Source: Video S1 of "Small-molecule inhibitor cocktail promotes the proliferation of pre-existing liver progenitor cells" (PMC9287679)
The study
The authors culture cells isolated from adult rat liver with three small-molecule inhibitors (Y-27632, A83-01 and CHIR99021, together "YAC"), sort the small cells from these cultures by flow cytometry, and test what the cells can become.

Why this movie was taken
Sorted small cells were put through a published protocol meant to induce cholangiocytes (bile duct cells), involving co-culture with mouse embryonic fibroblasts; these are called BEC-i (+) cells. Secretin was then added as a test of the ability to transport water. The movie is a single phase-contrast view with no fluorescent marker. It covers a period within 1 h of secretin stimulation, in 12 frames; the exact frame interval is not given, and no clock, label or scale bar is visible in the frames seen. The paper refers to luminal spaces between BEC-i (+) cells, but nothing in the frames marks them. Whether the flat surrounding background is fibroblasts is not stated. No untreated control is shown.

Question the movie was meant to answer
Do the luminal spaces between the cells change, or stay the same, during the hour after secretin, and if they change, how and where?

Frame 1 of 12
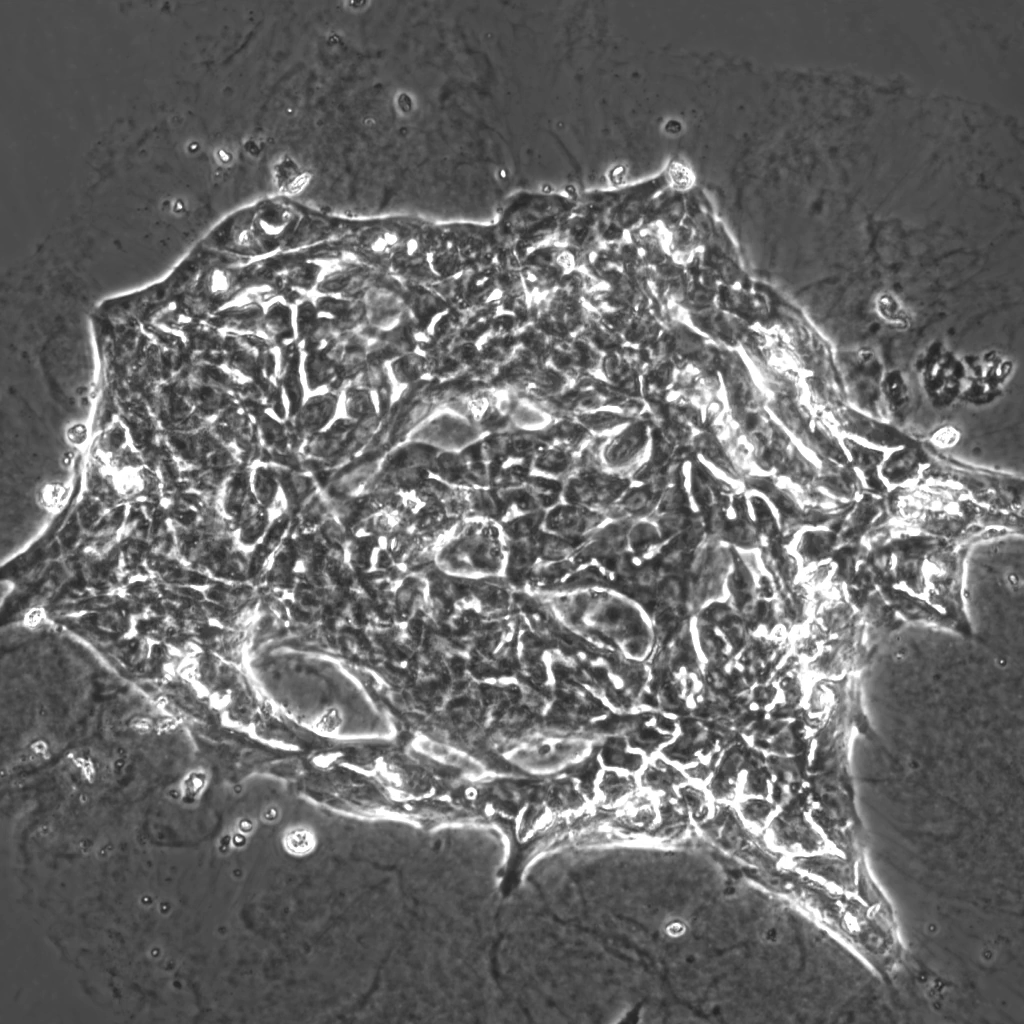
The rat-liver-derived BEC-i (+) cells have packed into a dense island, whose smooth edge bows inward between pointed attachment sites, as expected of a cohesive colony pulling on its anchors. The thin layer around it may be feeder fibroblasts.

Within the island, small dark cells meet along bright, branching seams, most distinct in the upper left and along the lower right margin. These resemble the narrow, canaliculus-like spaces that liver epithelial cells seal between their apical faces, but phase contrast alone cannot show polarity or tight junctions. Several larger, rounded or oval areas have bright rims and smooth grey interiors. They are probably lumens already holding fluid, although some could be gaps in the cell layer, since their grey resembles the surroundings.

In bile ducts, secretin binds its basolateral receptor and raises cAMP. Chloride then leaves through apical CFTR and is exchanged for bicarbonate, aquaporin-1 is inserted into the apical membrane, and water follows by osmosis. If these cells have acquired that machinery, closed spaces should swell, and gaps open to the medium should not fill in this way. This frame is the baseline: spaces of very different sizes already exist, so their presence is not evidence of a secretin response.

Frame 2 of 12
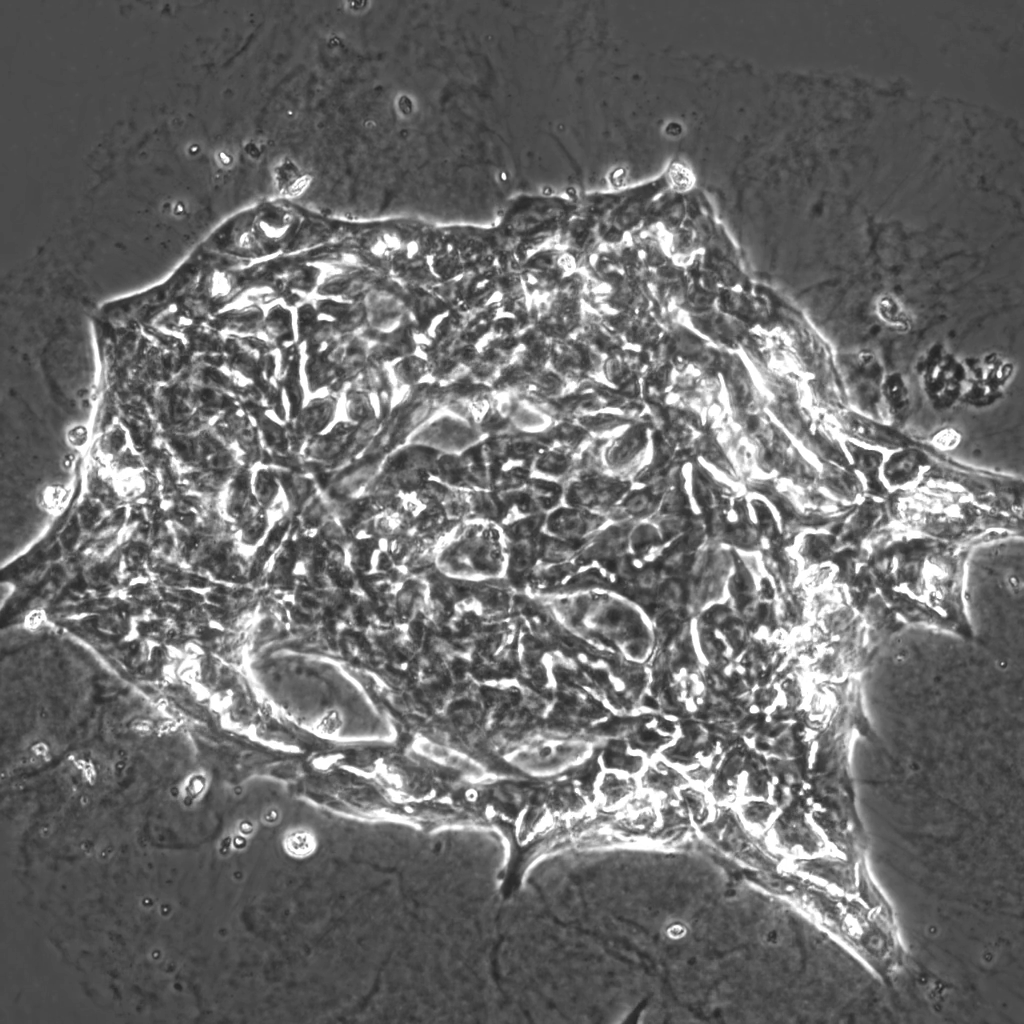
The cells of the island's outer belts have begun to part or change shape along their shared borders. Bright seams and clefts thicken above the angular pair, along the right margin and in the lower right corner, with a smaller gain on the left, so the bright share of the island rises from about 24% to 27%. Fluid entering narrow clefts would do this first where a thin gap needs little water to widen, but cells that round up also brighten in phase contrast.

The surrounding medium and debris keep their brightness, so a change of exposure is not the cause. The cells around the central space scarcely change, and the large lower-left oval, the central space and the angular pair keep their outlines. The margin and its anchor points hold, so the island is neither contracting nor spreading.

Secretin acts through cAMP and transporter insertion, which should take minutes. With the time of addition unknown, this early change could be a quick response or a drift already under way.

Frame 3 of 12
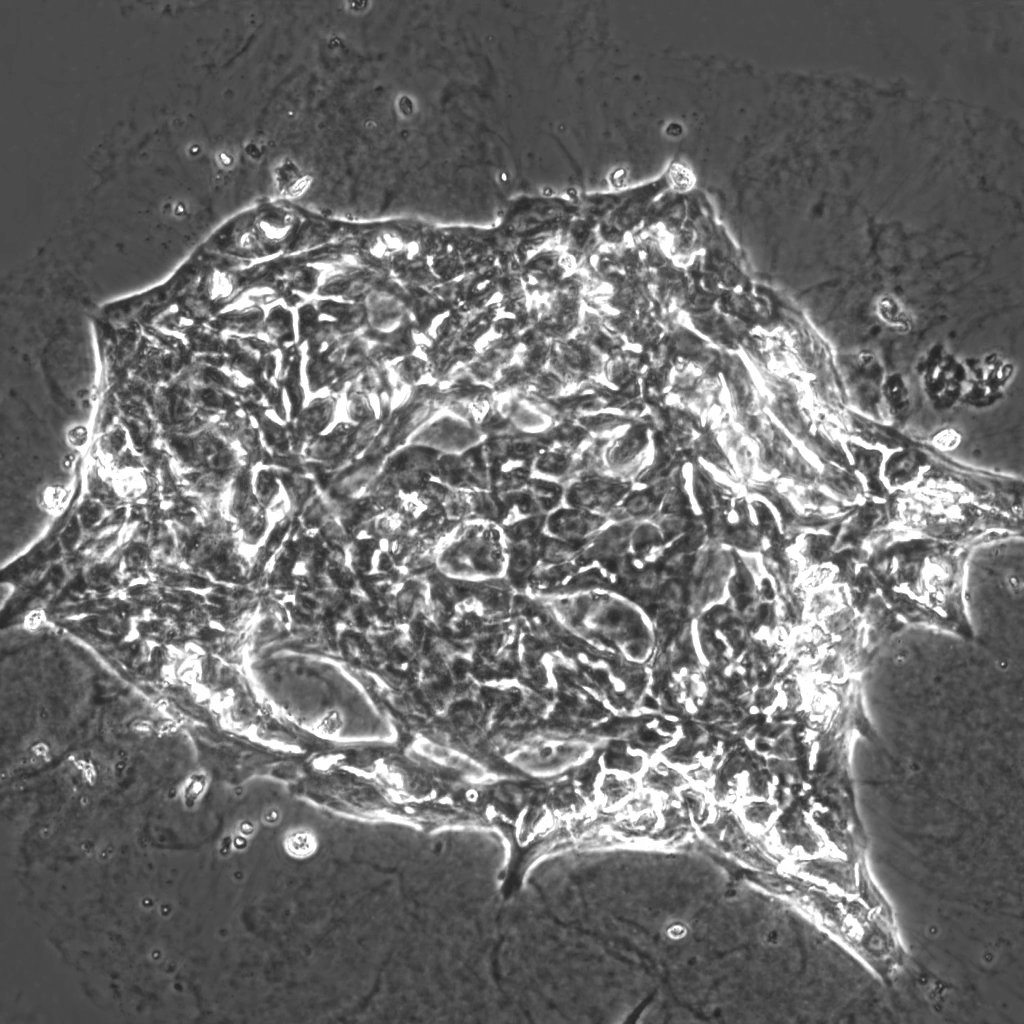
The outer belts continue to widen their narrow spaces in the same places, which argues against a one-frame flicker. Above the angular pair the small dark cells are now separated by fuller, brighter clefts, and a thin upright border there is becoming visible. Along the right margin and in the belt above it the seams broaden again, and in the lower right the branching seams thicken and begin to touch. Bright spaces now take up about 29% of the island.

Ion-driven water entry into sealed clefts would give this steady, same-direction change. Gradual rounding of the cells, or relaxation of the actomyosin around the clefts, would look alike.

The cells around the central space hold their pattern. The central space, the oval below and to its right, and the angular pair keep their outlines, so any fluid entering them is too little to move their walls, or escapes. The margin and anchors hold, so colony-wide contraction is not reshaping the spaces.

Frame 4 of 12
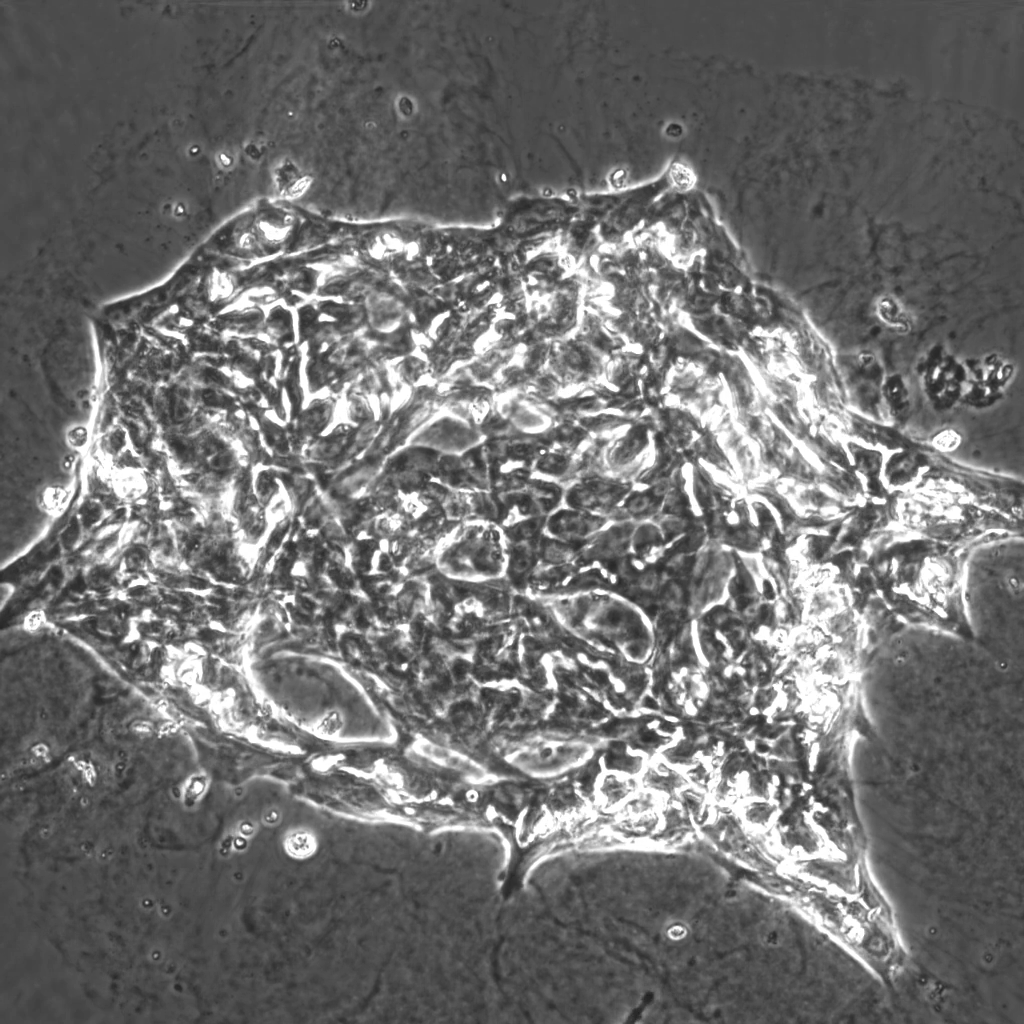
The packed cells above the angular pair are now clearly changing, as their clefts fill out into short bright bands. The upright border on the right of this group has become a distinct cleft with side branches, and the slit to its left is broader. The same process runs around the outer part of the island: the right margin, the lower right seams and the left side all gain, and bright spaces reach about 32% of the island.

Local secretion into sealed clefts could produce this, with water following secreted ions and pushing neighbours apart. Cells rounding or thickening remain an alternative, but they would have to do so over most of the outer island and in step.

The response is regional. The upper-left branched seams keep their layout while thickening slightly, and the cells around the central space change little. The angular pair, central space and large lower-left oval hold their outlines, so they may be open, leaky or too large to show a small inflow.

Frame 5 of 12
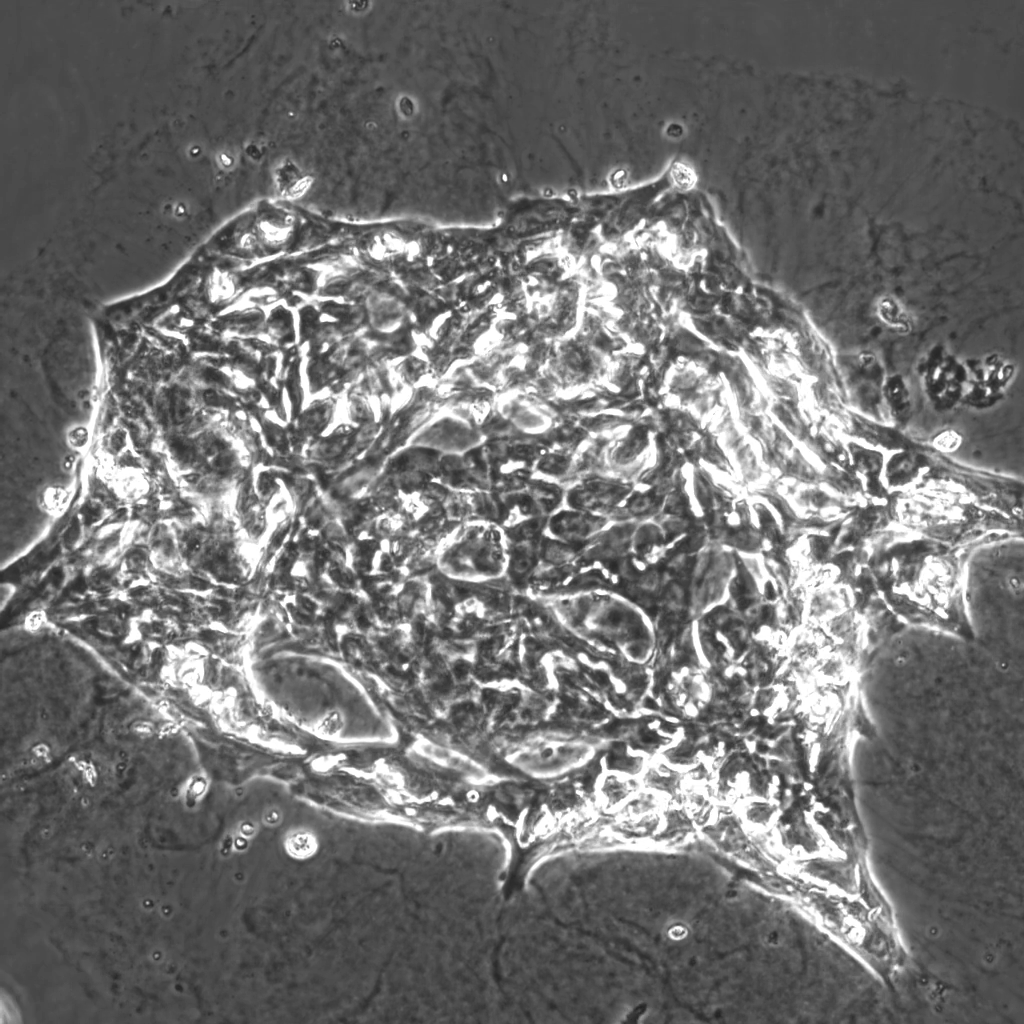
The cells above the angular pair continue to separate, but they are not alone. The upright cleft thickens and its side branches have blunt, rounded ends, as pressure would make in a sealed pocket, and the bands beside it join. On the left, the cells around a whorl-like pair of clefts also gain, and the right margin brightens further, so bright spaces now cover about a third of the island.

A second change accompanies the filling. In a rounded area below the upright cleft, and in others on the left, the outlines of individual cells are fading into a smooth grey patch with a bright rim. Fluid lifting a group of cells into a low blister would do this, as would cells pressing together or a lumen opening among them.

The cells around the central space still hold, as do the angular pair, the central space and the large lower-left oval. Secretin-driven transport is a reasonable guess, but there is no untreated colony for comparison.

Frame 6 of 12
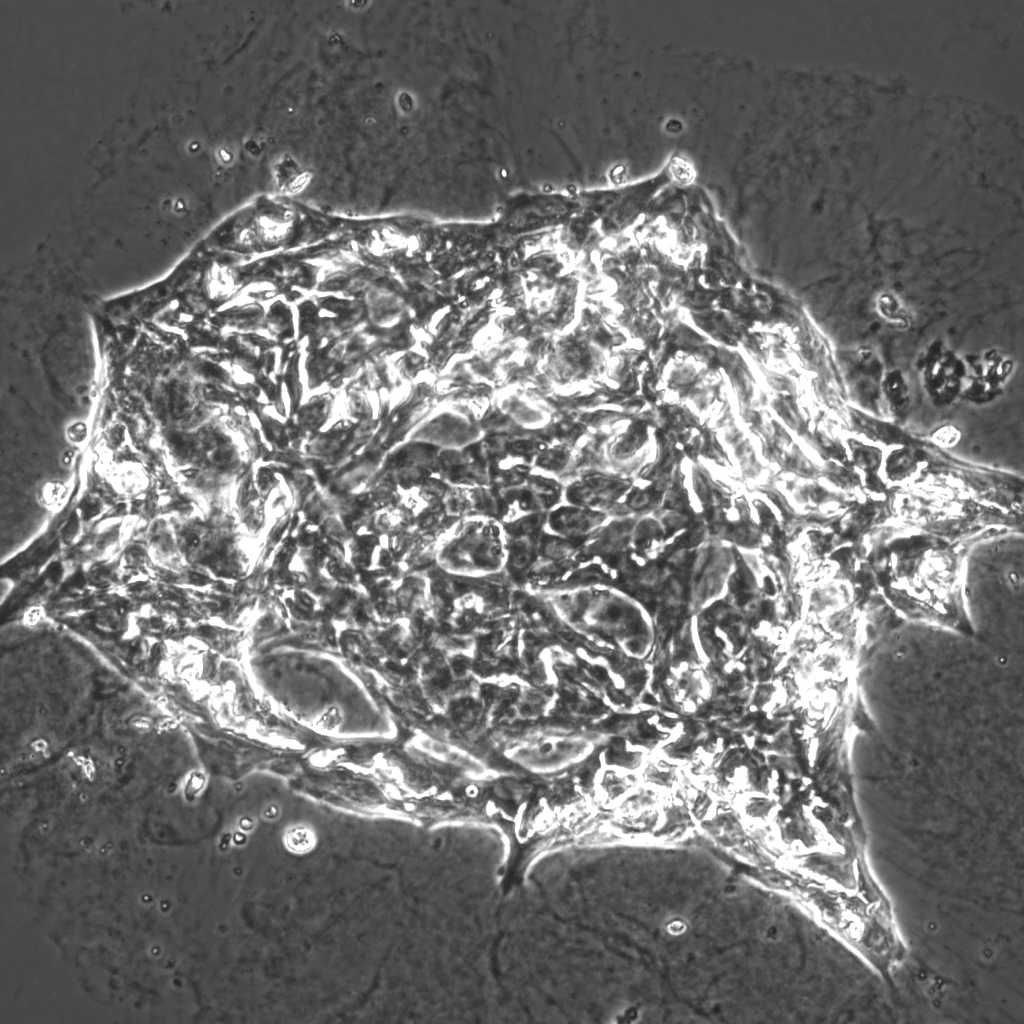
The outer island goes on widening its narrow spaces, but more slowly and less evenly. Above the angular pair the clefts still gain, and the upright cleft is slightly thicker. On the left, the bright bands round the whorl-like clefts grow, and in the upper left a few slits are fuller. By contrast, the right margin, which changed early, shows no further gain, and the lower right adds little. Clefts there may have reached a balance between inflow and leakage or the stiffness of their walls.

The grey patches below the upright cleft and on the left are now distinct, with smooth interiors and bright borders. Their persistence favours a real rearrangement, such as a rising blister or a spreading lumen, over a brief flicker.

The angular pair, central space and large lower-left oval keep their size and shape. The whole field shifts together, so that displacement is not cell migration, and the colony shows no contraction that would squeeze its spaces.

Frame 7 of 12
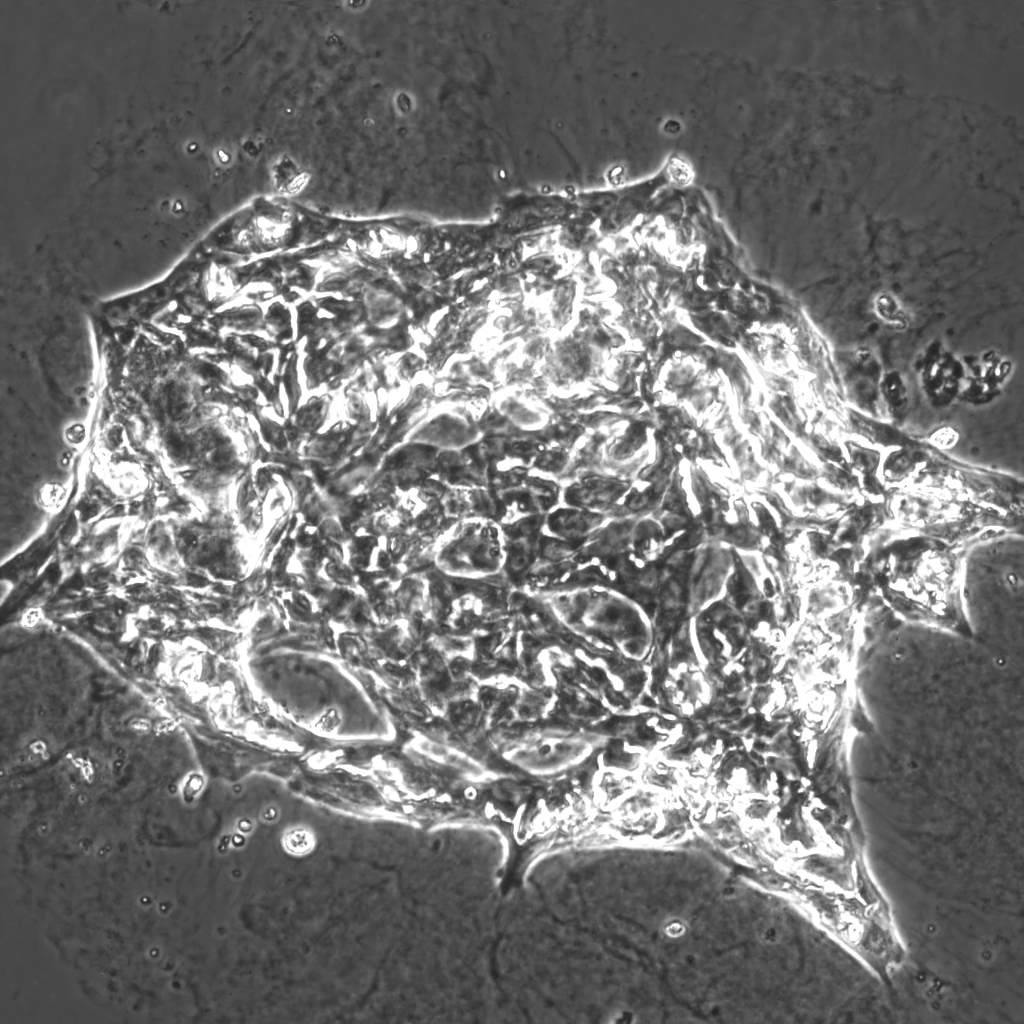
The cells of the outer belts resume a broader gain, and bright spaces now make up about 37% of the island. In the belt beside the right margin, in the lower right and on the left, separate seams run together into wide, winding bands. This is what neighbouring clefts would do if fluid kept entering them and they joined, although rounded cells packed side by side could also give such bands.

Part of the brightening above the angular pair is of another kind. A pale haze lies over the cells just left of the upright cleft, with the fine borders still visible through it, while the rest of the colony stays sharp. Something out of focus above these cells, or a brief local bulge, could cause it, so this patch should not be counted as filling yet.

The cells right of the central space change only slightly, with a somewhat fuller slit above and left of the forked border. The central space, its neighbouring oval, the angular pair and the large lower-left oval keep their outlines, and the margin stays anchored.

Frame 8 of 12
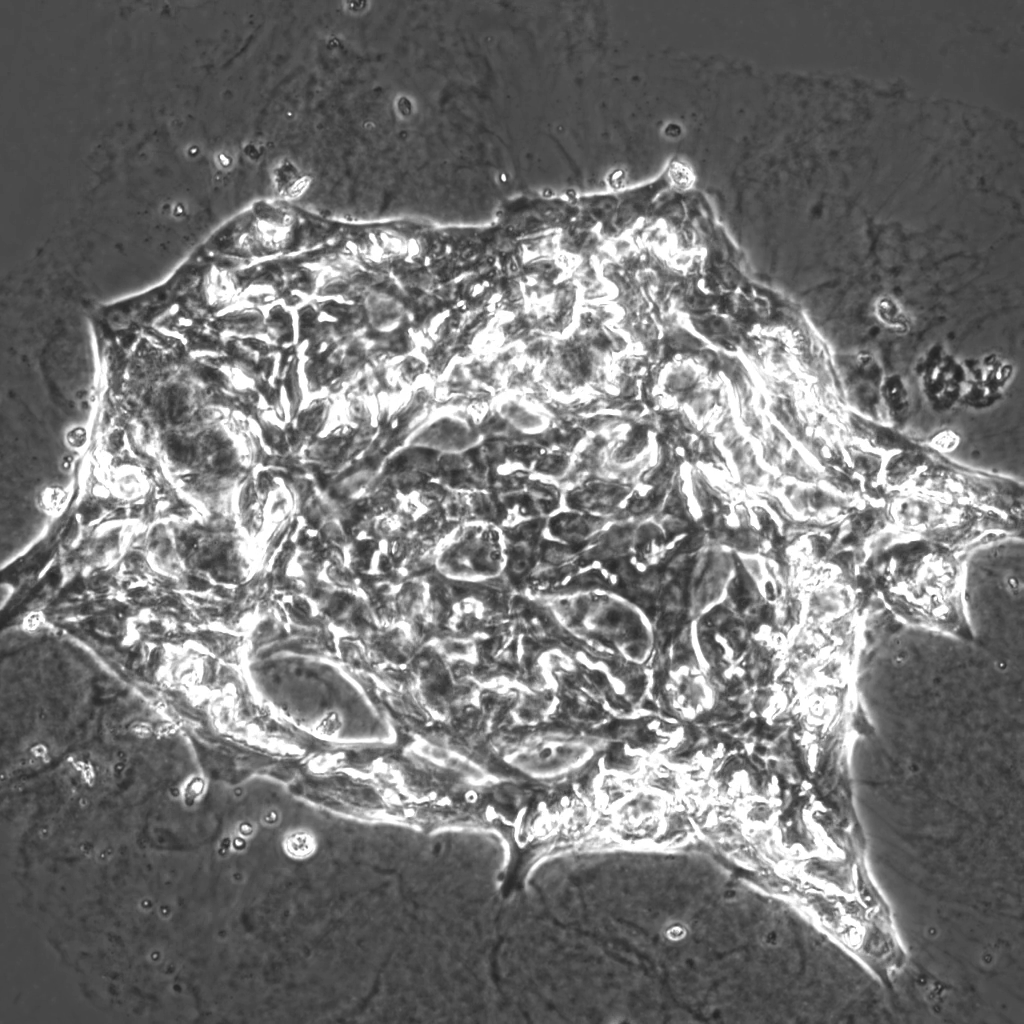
The change now spreads inward. Between the large lower-left oval and the central cells, which had been fairly quiet, seams thicken into winding bright bands and small grey patches begin to show among the cells. The beaded clefts below the neighbouring oval are plumper too. If fluid is the cause, these clefts have begun to fill later than those of the outer belts, perhaps because their cells respond more weakly or sit under different tension.

The haze over the cells above the angular pair has gone. Because only that spot cleared while the rest of the colony stayed sharp, it was a local, passing effect and not a shift of focus. Beneath it the upright cleft is wider than before the haze came, so the filling there continued.

The central space, its neighbouring oval, the angular pair and the large lower-left oval keep their outlines. The change is no longer small or confined to one group of cells, but without an untreated colony it cannot be assigned to secretin.

